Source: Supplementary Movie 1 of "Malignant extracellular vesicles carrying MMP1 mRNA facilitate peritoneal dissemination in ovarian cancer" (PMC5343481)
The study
The authors collect extracellular vesicles (EVs, small membrane vesicles released by cells) from human ovarian cancer cell lines and from control cells, and test in mice and in culture what they do to mesothelial cells, the layer that lines the peritoneal cavity.

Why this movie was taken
It is part of the culture experiments on human mesothelial cells. MeT-5A, a normal human mesothelial cell line, was seeded at 1 x 10^4 cells per well in 24-well plates. Left panel: EVs from HOSE1, an immortalized human ovarian surface epithelium line (control). Right panel: EVs from ES-2, an ovarian cancer line (clear cell type); the text gives 30 µg per well for ES-2 EVs. The panels are greyscale transmitted-light images with no fluorescent marker; the coloured backdrop around them is not data. Recording began immediately after EVs were added and covers 0 to 48 h (Keyence BZ-X700 microscope); the frame interval is not stated and no clock is visible in the frames supplied. Scale bar 20 µm.

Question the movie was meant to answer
Does the appearance or behaviour of MeT-5A cells over 48 h depend on which EVs they receive, and if so, how and when?

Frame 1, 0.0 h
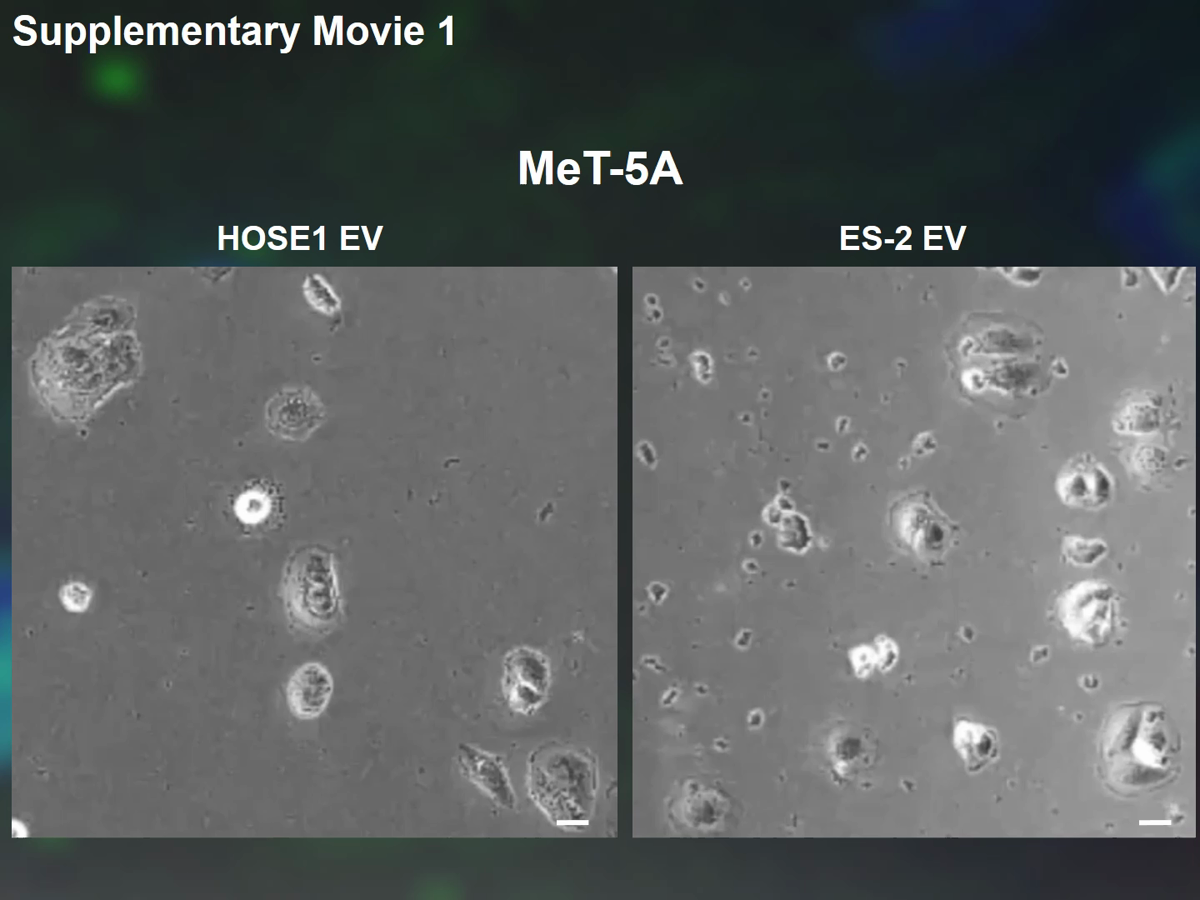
Mesothelial cells normally form a flat, tightly joined sheet over the peritoneal cavity, a barrier that disseminating ovarian cancer cells must cross. Here MeT-5A cells stand in for that lining, but at this density they sit mostly alone or in small groups, so the movie can test how individual cells spread, move, divide or survive rather than how a sealed monolayer holds. EVs carry proteins, lipids and RNAs that recipient cells can take up, usually by endocytosis or membrane fusion. HOSE1 EVs control for vesicle exposure itself, and the question is whether the ES-2 cargo adds something.

At the start, both cultures already mix states of adhesion: some cells have spread thin, phase-pale margins around a thicker granular centre, while others are compact and bright, meaning rounded and weakly attached, in division or dying; a single frame cannot say which. The cultures are not perfectly matched. The ES-2 well holds more thick, bright cells and many scattered bodies several micrometres across. Single EVs are too small to resolve here, so these are probably cell fragments or aggregates. Because recording begins right after addition, I would treat these differences as baseline rather than a response to EVs.

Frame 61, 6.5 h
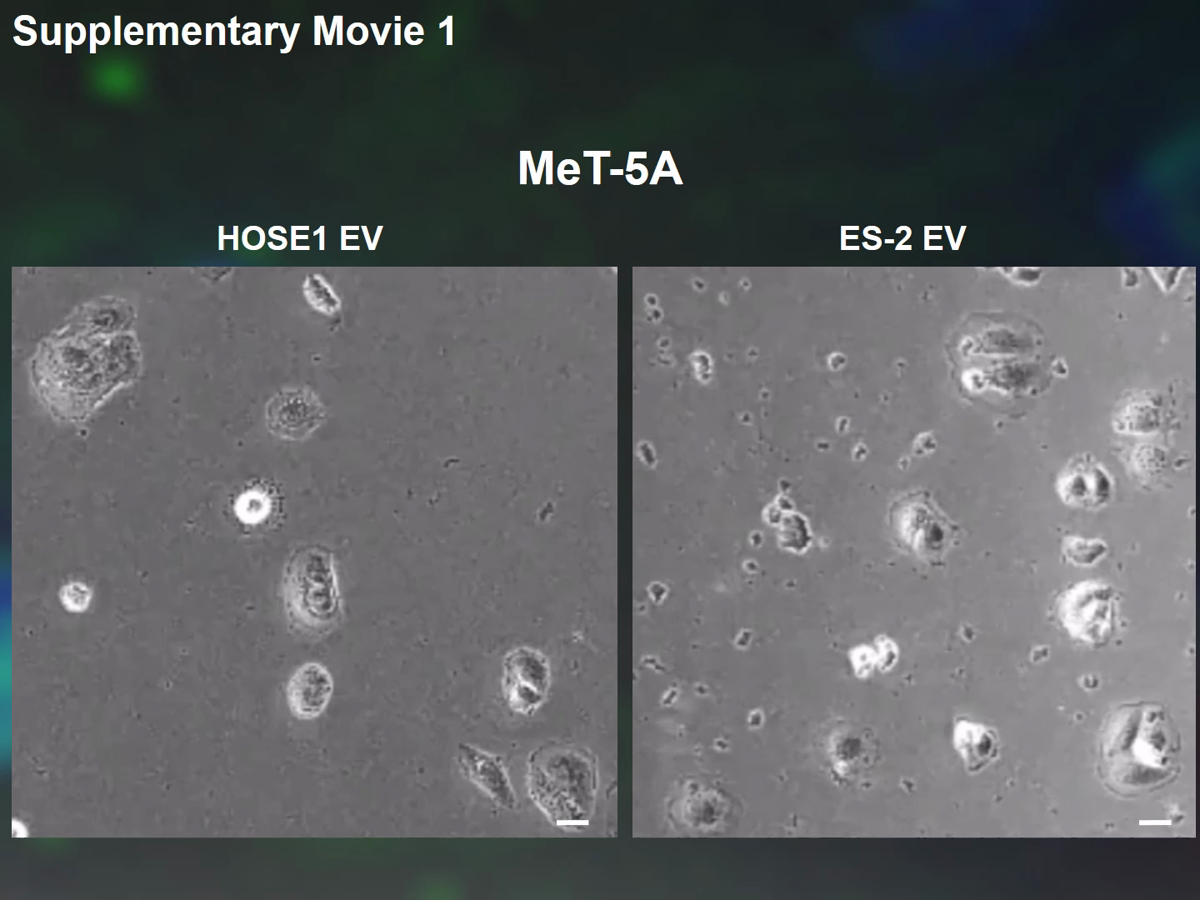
Neither culture visibly changed: every MeT-5A cell keeps its outline, its thin margin and its internal granules, and even the loose bodies in the ES-2 well stay exactly where they were. Living, attached cells almost never hold this still for hours. Their lamellipodia normally ruffle within minutes, organelles shift, and a cell rounded for mitosis usually divides or respreads within an hour or two. Because both wells are equally motionless, the movie is probably holding its opening image here, so the 6.5 h label may not be real elapsed culture time.

I would therefore not read this stretch as resistance to EVs or as a lag before a response, nor use the unchanged bright, rounded cells to decide between mitosis, weak attachment and death. EV uptake could begin within this time in other cells, but nothing here reports it. The baseline differences between the wells still stand.

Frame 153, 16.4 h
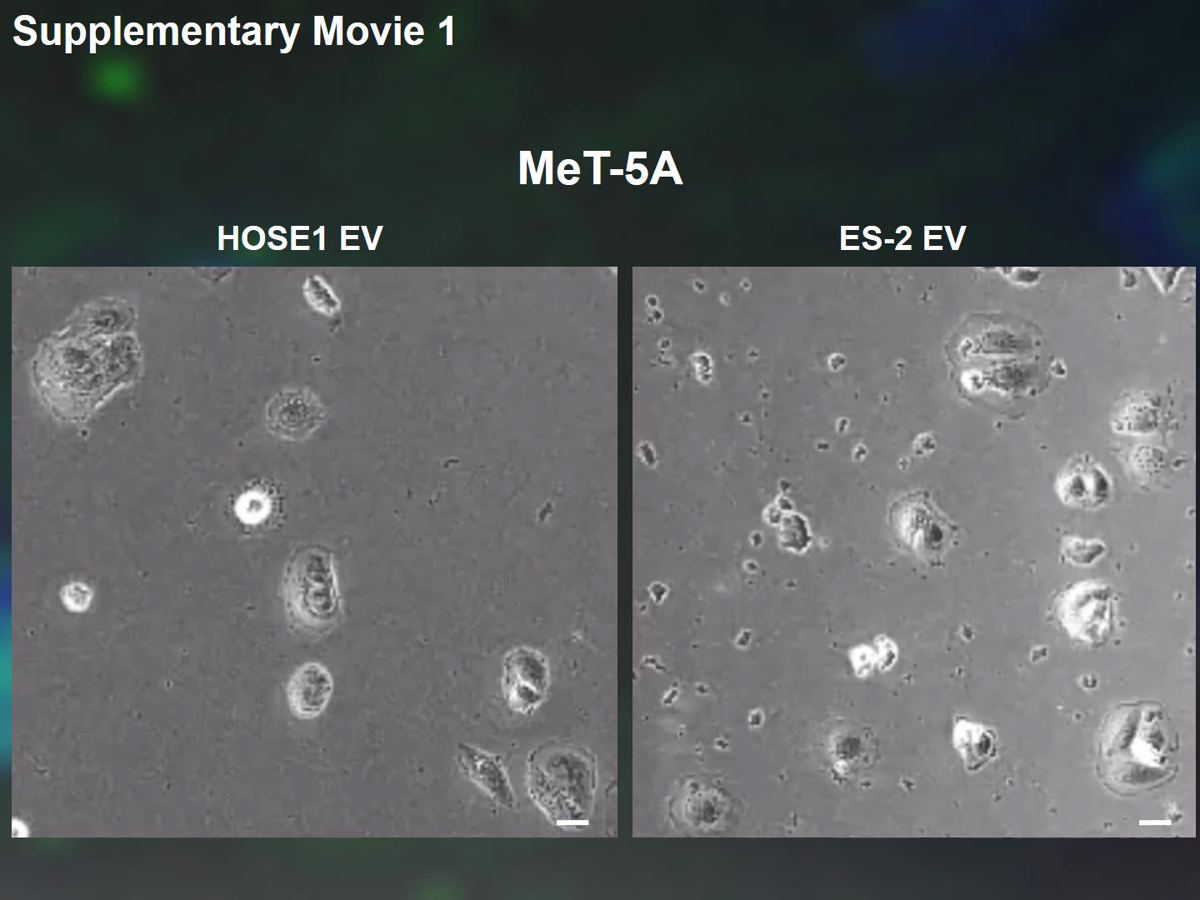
The MeT-5A cells again show no visible change under either EV treatment. The spread cells keep the same margins and granules, the bright rounded cells neither divide, flatten nor break up, and the loose bodies beside the ES-2-treated cells have not drifted.

This strengthens the earlier reading that the opening image is being held. Ten nominal hours is long enough for living mesothelial cells to crawl, for a mitotic cell to finish dividing and for a dying cell to bleb or detach. Two separate cultures would not both stop all of this at once, and even fixed or dead cells would not keep unattached debris in place. The culture is therefore probably still at or near the moment of EV addition, and the 16.4 h label should not be used to time a response. These frames cannot tell us whether ES-2 EVs act early, late or not at all; the baseline mismatch between the wells remains the only difference seen.

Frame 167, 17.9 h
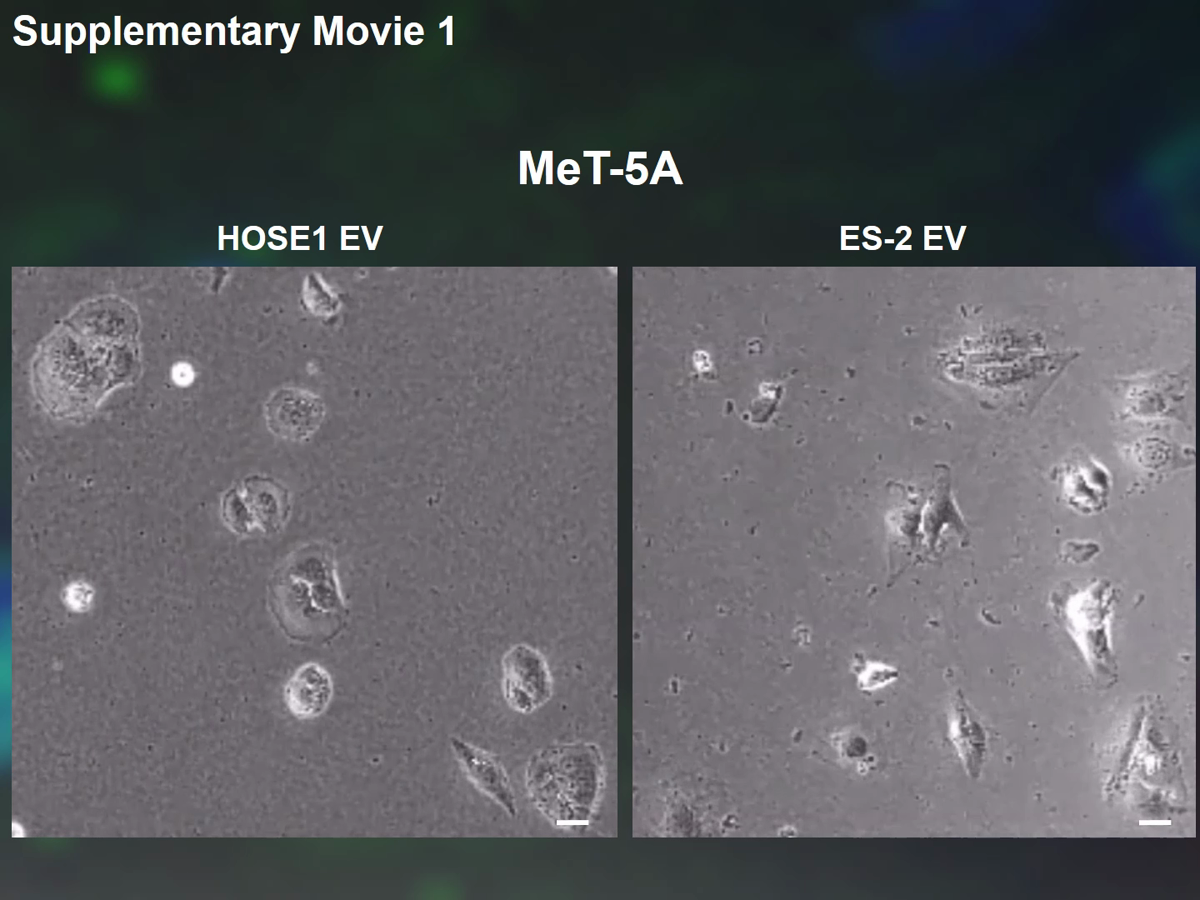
MeT-5A cells given ES-2 EVs are changing from rounded to polarized shapes, while most HOSE1-EV cells keep broad, rounded margins. In the ES-2 well, the upper pair draws out into pointed ends, the central cells push out several arms, a compact cell becomes a spindle, and the large lower cell loses its smooth rim for an angular outline. Probably actin protrusion is concentrating at a few sites while the rest of the edge retracts. This resembles a mesenchymal-like shift, but shape alone does not show a change of identity, a few cells stay round, and one control cell was spindle-shaped from the start.

The control cells are alive and cycling: one bright, rounded cell splits into two bodies that flatten side by side, so it was in mitosis.

Movement begins only at the 16.8 h label, and each new image appears to be 20 min of culture, so this scene is about 2.3 h after EV addition. That is early for a transition driven by new transcription; fast signalling to the cytoskeleton, or cells still settling after seeding, would fit as well. Many loose bodies in the ES-2 well have also disappeared, by drift, breakdown or uptake. Baseline differences still limit attribution to EV cargo.

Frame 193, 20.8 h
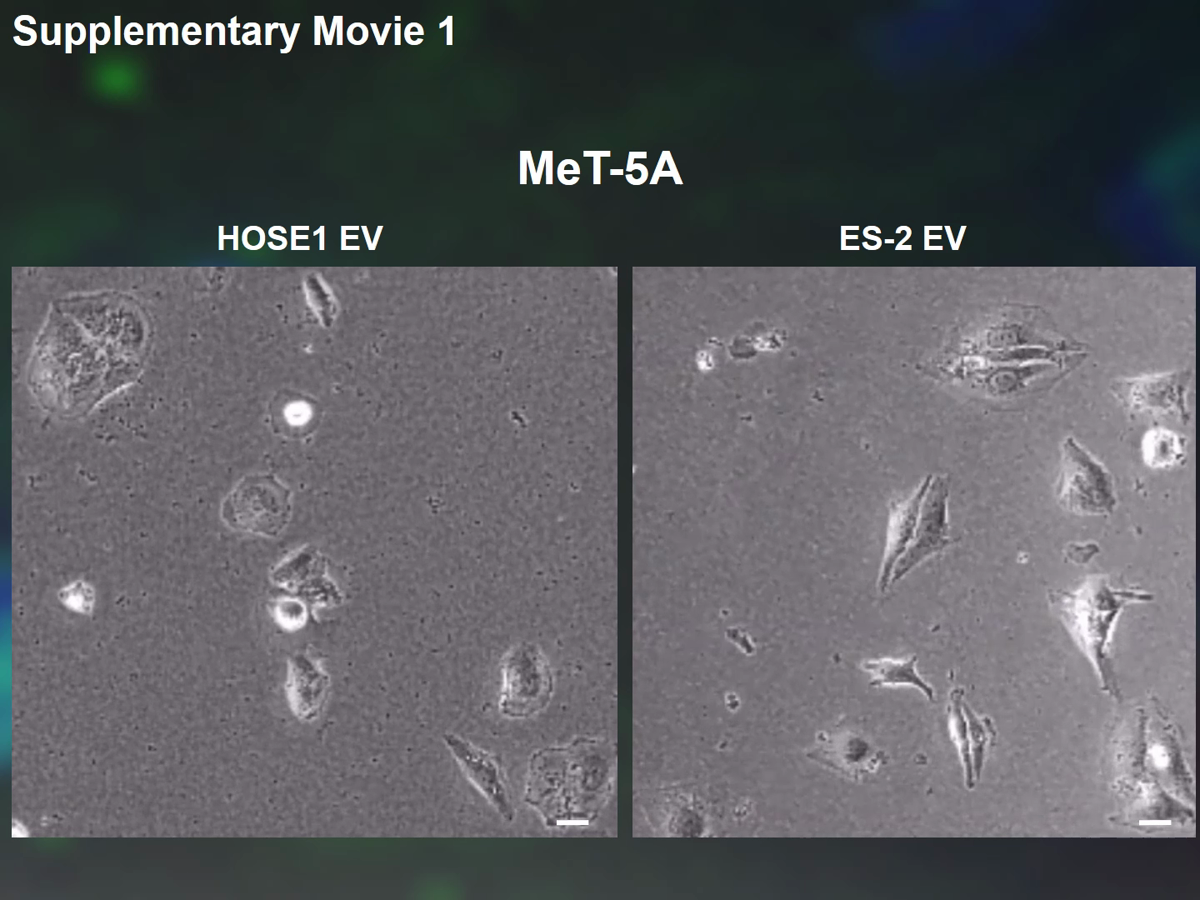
MeT-5A cells given ES-2 EVs are stabilizing a front-to-back axis. The central pair loses its side arms and narrows into two spindles lying side by side, and the bright cell near the right edge flattens into a teardrop with one pointed end. The small spindle first lengthens, then swings round and shortens with a forked end, so its protrusions are still being rebuilt, probably by local actin assembly and rear contraction. Polarity has spread to more cells without clear long-distance migration.

The control cells are also active, but the large spread ones stay broad, and the bright lower cell only flattens into a short oval. Two spread control cells round up abruptly, as does one ES-2-treated cell near the edge. This probably marks mitotic entry in both wells, though no further division is seen yet and detachment remains possible.

The control pair that split earlier keeps a visible border for most of this stretch, then lies within one smooth outline. The daughters have either overlapped and joined closely or begun to merge after incomplete cytokinesis; the border alone cannot decide.

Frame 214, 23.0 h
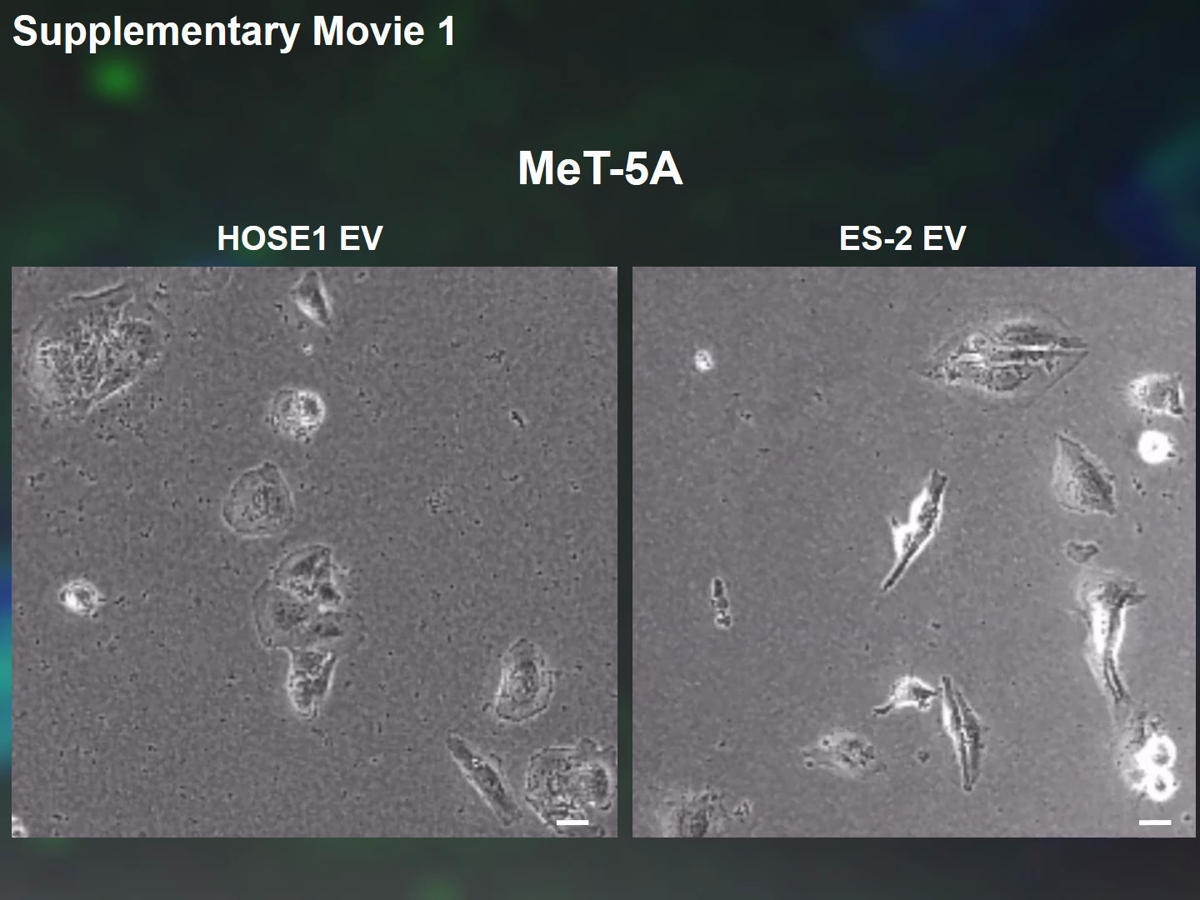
MeT-5A cells divide under both treatments. The two rounded control cells were in mitosis: each splits into two bodies, one after the other. The lower pair flattens quickly and spreads beside its neighbours as broad cells, so adhesion is rebuilt without elongation. The upper pair is only beginning to respread, and its boundary is unclear.

In the ES-2 well, one member of the central pair rounds into a bright ball against its spindle-shaped partner, then becomes two bodies stacked along the partner's length within about an hour of culture time. Its daughters stay thick and pressed to the partner, one with a short side arm, so the narrow, bright bundle is a recent division beside a still-polarized cell, and the partner may be acting as a track for respreading.

The multi-armed cell nearby withdraws its arms into a column with a thin tail, probably because actomyosin contraction outpaces spreading. The small cell repeatedly extends and retracts processes, touching the neighbouring spindle without settling on one axis, so its polarity is still unstable.

Two bright round bodies appear abruptly at the lower edge, possibly division, though rounding of two cells is equally possible. The round cell near the right edge stays round and undivided, so its fate is open.

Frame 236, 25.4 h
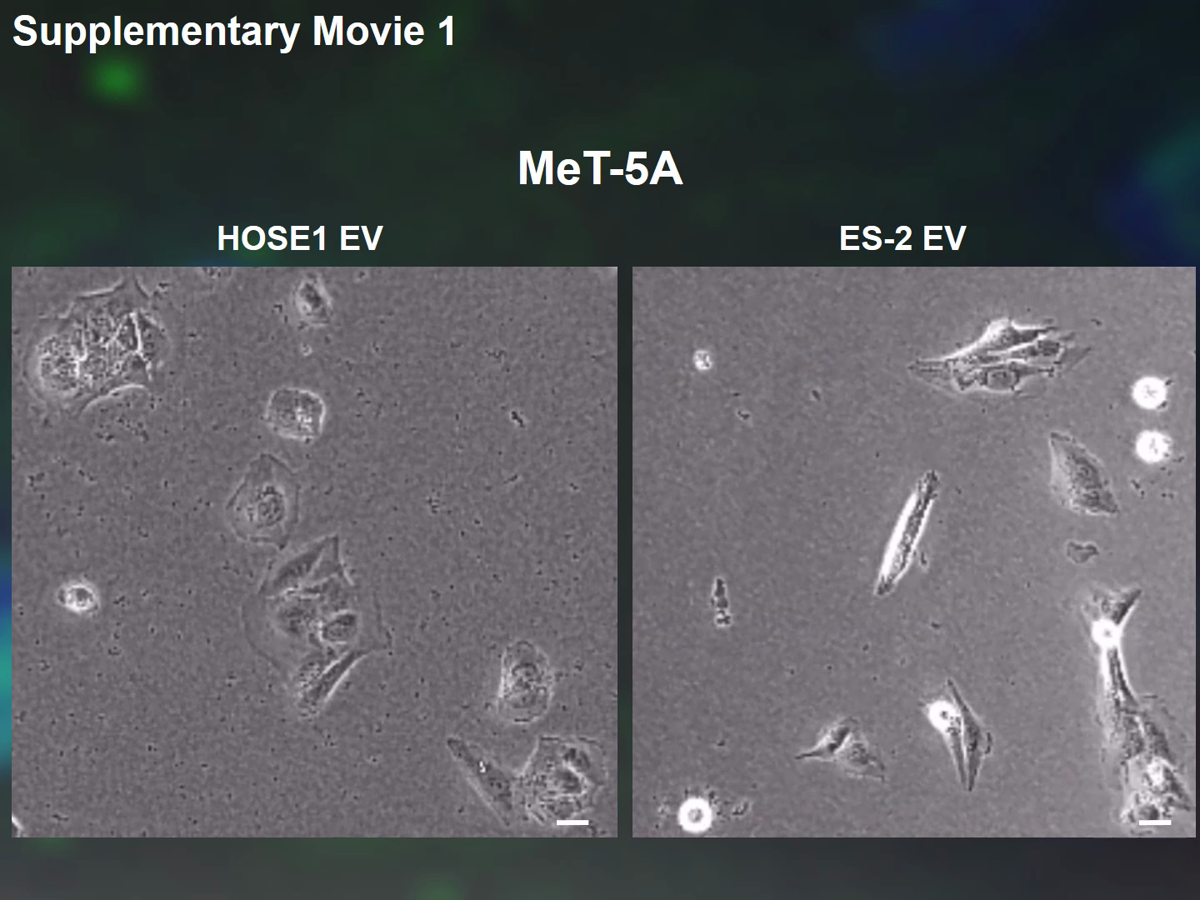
MeT-5A cells are cycling under both EV treatments, but daughter cells rebuild different shapes. In the ES-2 well, a spread lower cell contracts, rounds and splits into two bodies that quickly draw out pointed ends; a bright body in the upper group also splits, and that group becomes narrower, more angular cells. Control daughters in the lower cluster instead flatten into its broad outline. Mitosis dismantles most adhesions, so ES-2-treated daughters probably re-establish polarity as they reattach, though one control cell elongates too.

The two bodies at the lower ES-2 edge flatten side by side, favouring the division suspected earlier. The central bundle stays aligned but smooths its sides and blunts its tips, probably under actomyosin tension.

Other ES-2-treated cells round without dividing: a second at the right edge, one at the lower edge, one inside the column while its arms stay stretched, and the small unstable cell, now against its spindle neighbour. The divisions here take about an hour of culture time from rounding to splitting, but the older right-edge cell has been round for nearly 8 h and its edge neighbour, the lower-edge cell and the column's ball for more than 2 h. Mitotic arrest, weak adhesion or early death are possible.

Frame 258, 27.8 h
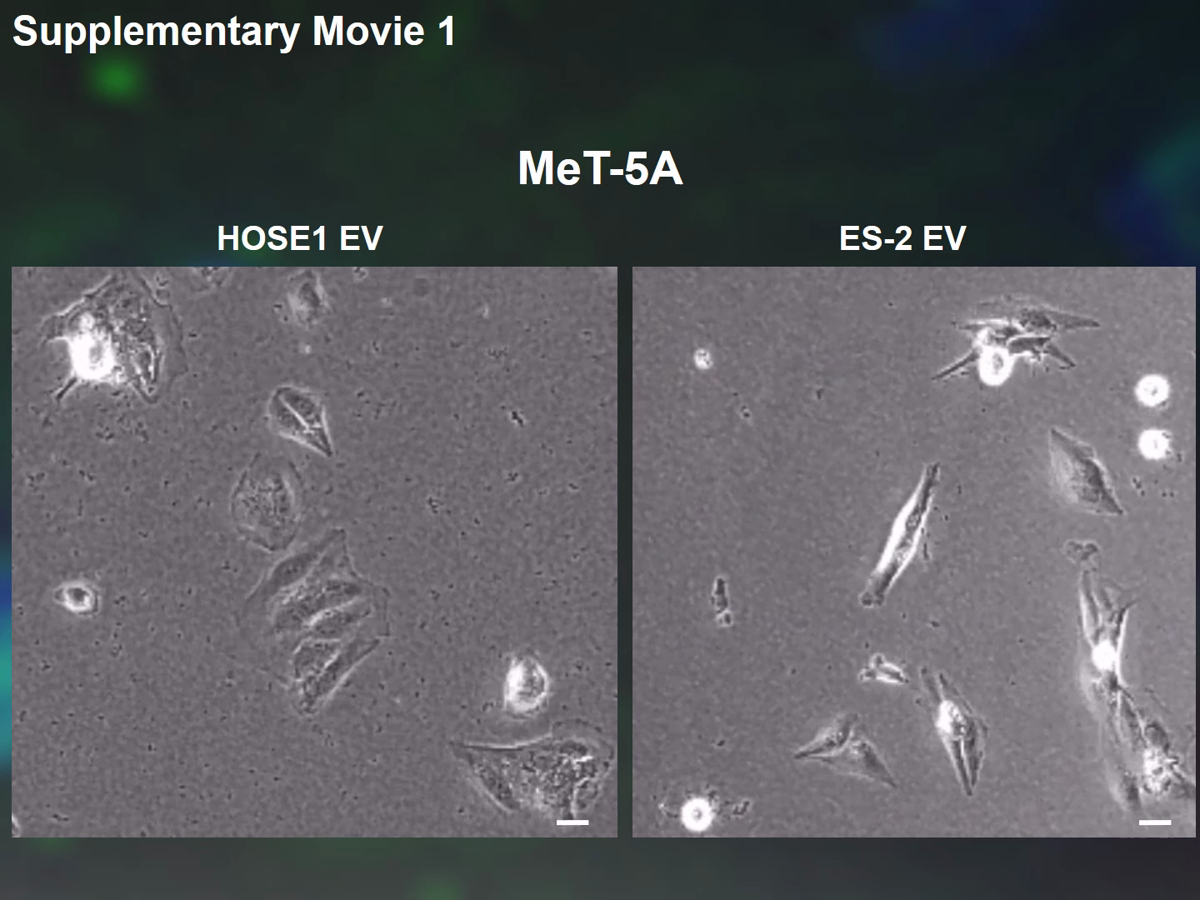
MeT-5A cells are still dividing in the ES-2 well, and their daughters quickly regain elongated shapes. One upper-group cell rounds, splits and flattens into narrow cells, then a neighbour rounds. The small cell resting against the spindle, whose rounding I had left open, now respreads and releases a small body that moves away while a bright remnant stays. This was probably mitosis with one daughter crawling off, though no clear cleavage is visible and a shed fragment remains possible. The column's top end draws out thin processes, and the central bundle tapers with small spread feet at its tips, consistent with protrusion and adhesion confined to the ends.

The control contrast is weaker than my last note implied: one isolated cell becomes a pointed teardrop, and the middle cluster resolves into narrow, parallel cells. Elongation is therefore not unique to ES-2 EVs. Even so, the control cell that was a free spindle from the start widens and joins the lower cluster, so cell-cell contact there wins over polarity. Two control cells also contract and brighten, possibly entering mitosis.

Four ES-2-treated cells, two at the right edge, one at the lower edge and one in the column, stay round and undivided, making arrest or failed adhesion likelier than normal mitosis.

